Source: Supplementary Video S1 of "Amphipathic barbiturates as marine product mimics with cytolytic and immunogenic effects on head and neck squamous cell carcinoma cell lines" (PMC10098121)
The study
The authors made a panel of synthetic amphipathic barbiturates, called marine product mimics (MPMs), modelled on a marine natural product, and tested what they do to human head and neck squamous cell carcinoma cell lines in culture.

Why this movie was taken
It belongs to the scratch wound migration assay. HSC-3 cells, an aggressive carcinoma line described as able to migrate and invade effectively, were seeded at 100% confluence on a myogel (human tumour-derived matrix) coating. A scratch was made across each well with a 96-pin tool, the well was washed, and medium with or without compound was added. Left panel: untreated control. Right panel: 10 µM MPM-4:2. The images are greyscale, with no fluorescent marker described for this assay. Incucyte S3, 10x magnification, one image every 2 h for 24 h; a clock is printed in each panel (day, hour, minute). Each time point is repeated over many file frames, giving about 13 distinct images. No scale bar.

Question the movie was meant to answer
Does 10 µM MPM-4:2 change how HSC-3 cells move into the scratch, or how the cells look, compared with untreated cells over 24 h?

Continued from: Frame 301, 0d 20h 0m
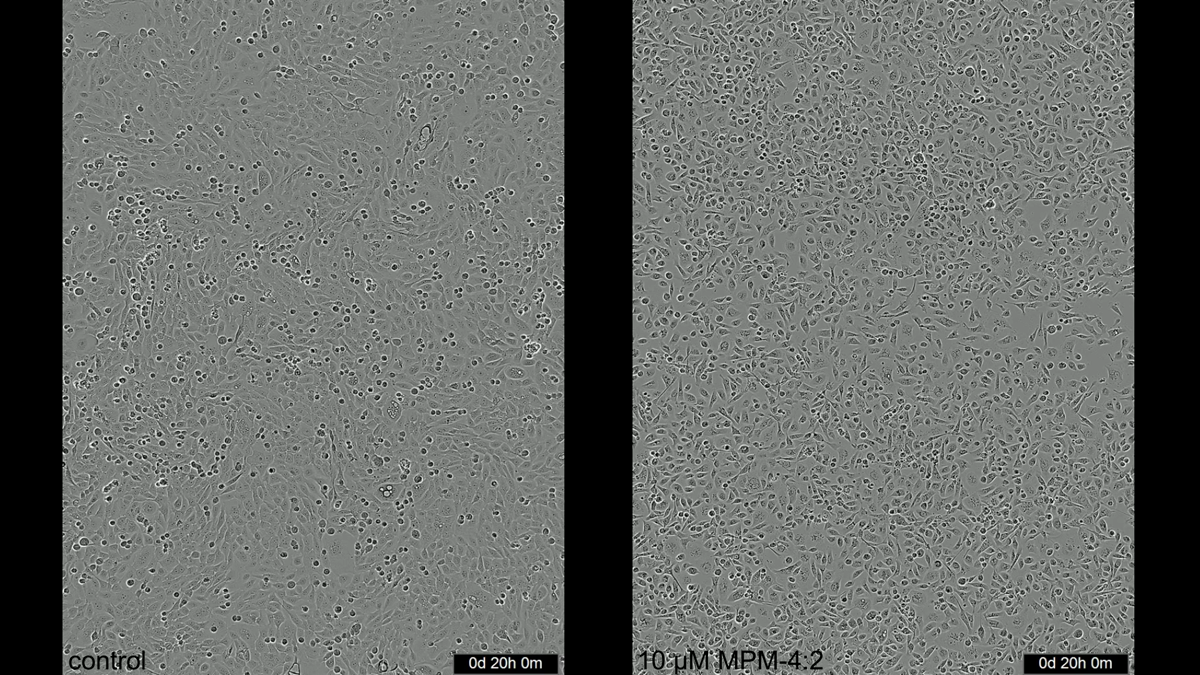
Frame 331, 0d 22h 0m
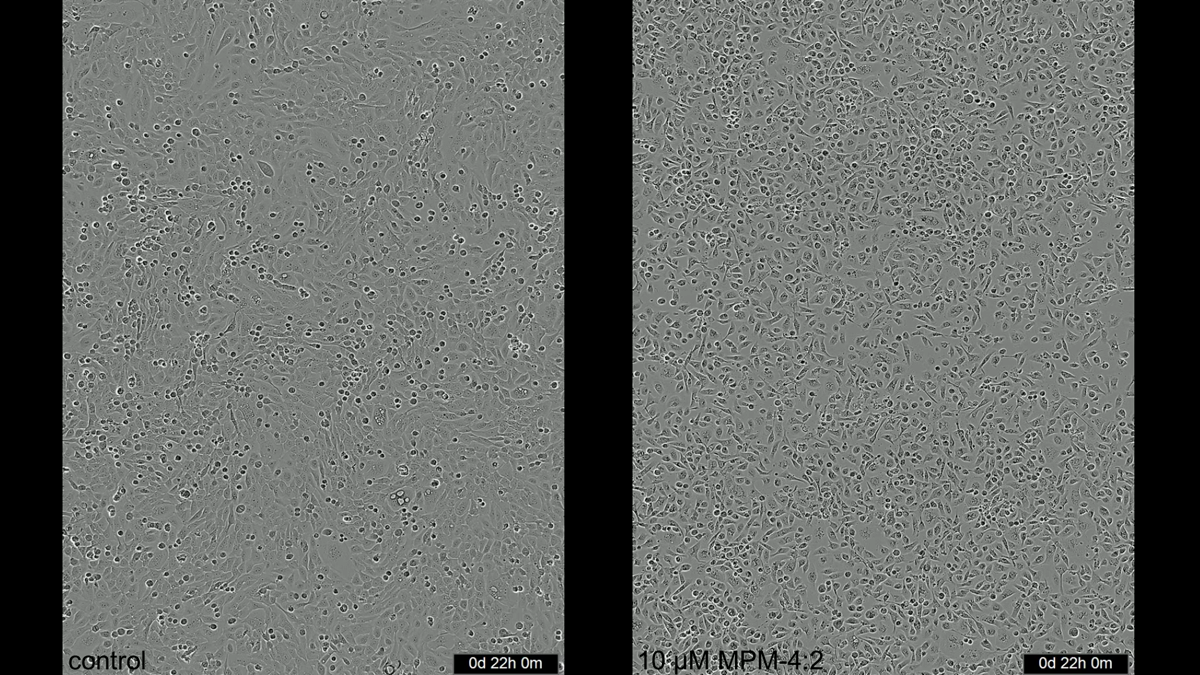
The MPM-4:2-treated cells have crossed the whole wound but still do not seal it. Spindle and small polygonal cells keep entering the last pocket, where bare matrix has roughly halved in two hours, and the opening in the sheet behind has begun to refill. Even so, gaps persist between the cells. Most treated cells stay narrow and separate, whereas control cells are broad and flat and touch on all sides. Treated cells may therefore spread less, or form weaker contacts, as well as migrate more slowly; cells in the old wound are also somewhat sparser than in the sheet behind, which could help leave gaps. The sheet remains attached, without a wave of rounding or loss.

The control monolayer stays confluent but still flows internally: two vacuolated cells moved in opposite directions along the old wound, by roughly a cell width or less, which a field shift cannot produce. Rounded cells have regrouped into new chains and clusters without obviously becoming rarer, consistent with a loosely held population, though some may be dividing or dying.

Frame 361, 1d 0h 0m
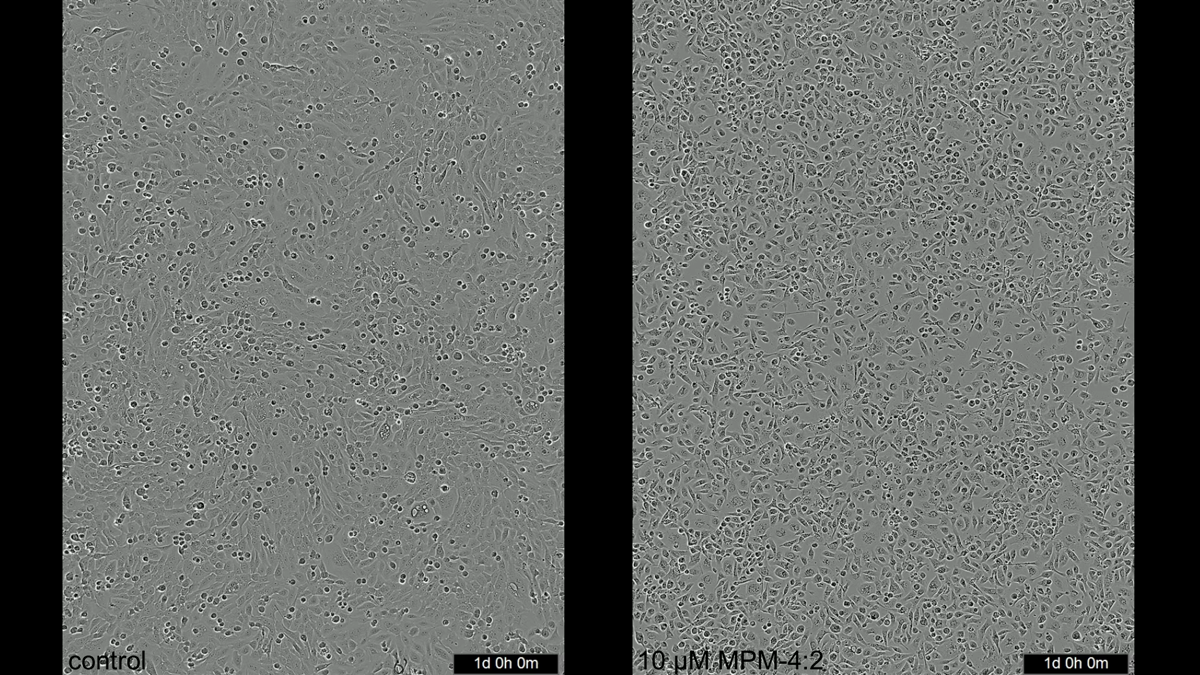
The MPM-4:2-treated cells end the day spread across the old wound but still not sealed into a layer. Spindle, teardrop and small polygonal cells have changed places along the seam, so they still crawl, yet bare matrix remains between them, especially near the last end to close. Cover there has improved only slightly since 22 h. Some cells trail long, thin processes, which could be tails slow to detach or narrow protrusions; slow rear release would fit the reduced speed, but this is a guess.

The control monolayer stays confluent and keeps sliding within itself: vacuolated cells near the old seam have drifted one way while a large oval cell farther back has moved the other. Rounded cells persist in new groupings.

Overall, in this pair of wells, MPM-4:2 goes with slower migration and leaves cells throughout the sheet narrower and less connected, without blocking movement or causing mass detachment. The treated sheet behind the wound is about as crowded as it was at 6 h, so loss of cells is an unlikely cause. Reduced division and well-to-well variation remain possible contributors.

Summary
HSC-3 carcinoma cells close a scratch by crawling over myogel into space freed of neighbours. In epithelial cells generally, actin-driven protrusion, integrin grip and myosin contraction power this movement; none of these is directly visible here. Both wounds began about equally wide, with straight, compact edges. By 4 h the control gap had shrunk by roughly 40% and the MPM-4:2 gap by about a quarter, with loose teardrop and spindle cells leading both advances. Control fronts met along much of the wound at 8 h and formed a continuous layer by 10 h, while treated cells still had a little over 40% of their gap at 8 h and 30% at 10 h. Treated fronts first touched at 14 h, joined along most of the wound by 16 h, and scattered through the last pocket by 20–22 h, but bare matrix remained at 24 h. By about 10 h cells throughout the treated sheet had become slender and set apart. The confluent control kept sliding internally and carried many rounded, refractile cells. Migration probably drove most early closure; division may have contributed later.

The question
Yes: in these wells, HSC-3 cells in 10 µM MPM-4:2 advance at about 60% of the control's speed while both wounds are wide open, take roughly twice as long for their fronts to meet, and look different. The 8 h frame shows the speed difference best, with control fronts meeting while over 40% of the treated wound is open; 14 and 18 h show delayed, incomplete joining. At 24 h treated cells are narrower and more separate, in the sheet as well as the old wound, whereas control cells are broad and continuous. Treated cells still polarise and crawl, without mass detachment or thinning of the sheet. The answer is clear for slower closure in this pair, but partial for cause: one well each, an initially patchier treated sheet, and no markers for death, division, adhesion or cytoskeleton.

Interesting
1. Treated cells stay narrow and leave bare matrix although the sheet is still crowded with cells at 24 h. The sheet began as a cobblestone and drew apart gradually, far from the wound too. Poor spreading or weak cell contacts, rather than cell loss alone, could leave the wound unsealed. The difference is clear, the cause uncertain. Nuclear counts, cell-area measurement, and paxillin, actin and E-cadherin staining would separate these.

2. Rounded, refractile control cells crowd the closing seam, most densely at 10–12 h, then persist over a wider band. They could be extruded or loosely attached cells, with some dividing or dying. Their persistence is clear; their identity is not. Caspase and phospho-histone H3 markers, confocal sections and faster imaging would tell.

3. Control cells keep sliding after confluence, with aligned bundles and vacuolated cells drifting in opposite directions. This could mean contact inhibition only weakly arrests these carcinoma cells. I am fairly sure of the movement, less of its meaning. Nuclear tracking in unscratched monolayers, with and without MPM-4:2 and beside non-tumour keratinocytes, would test it.

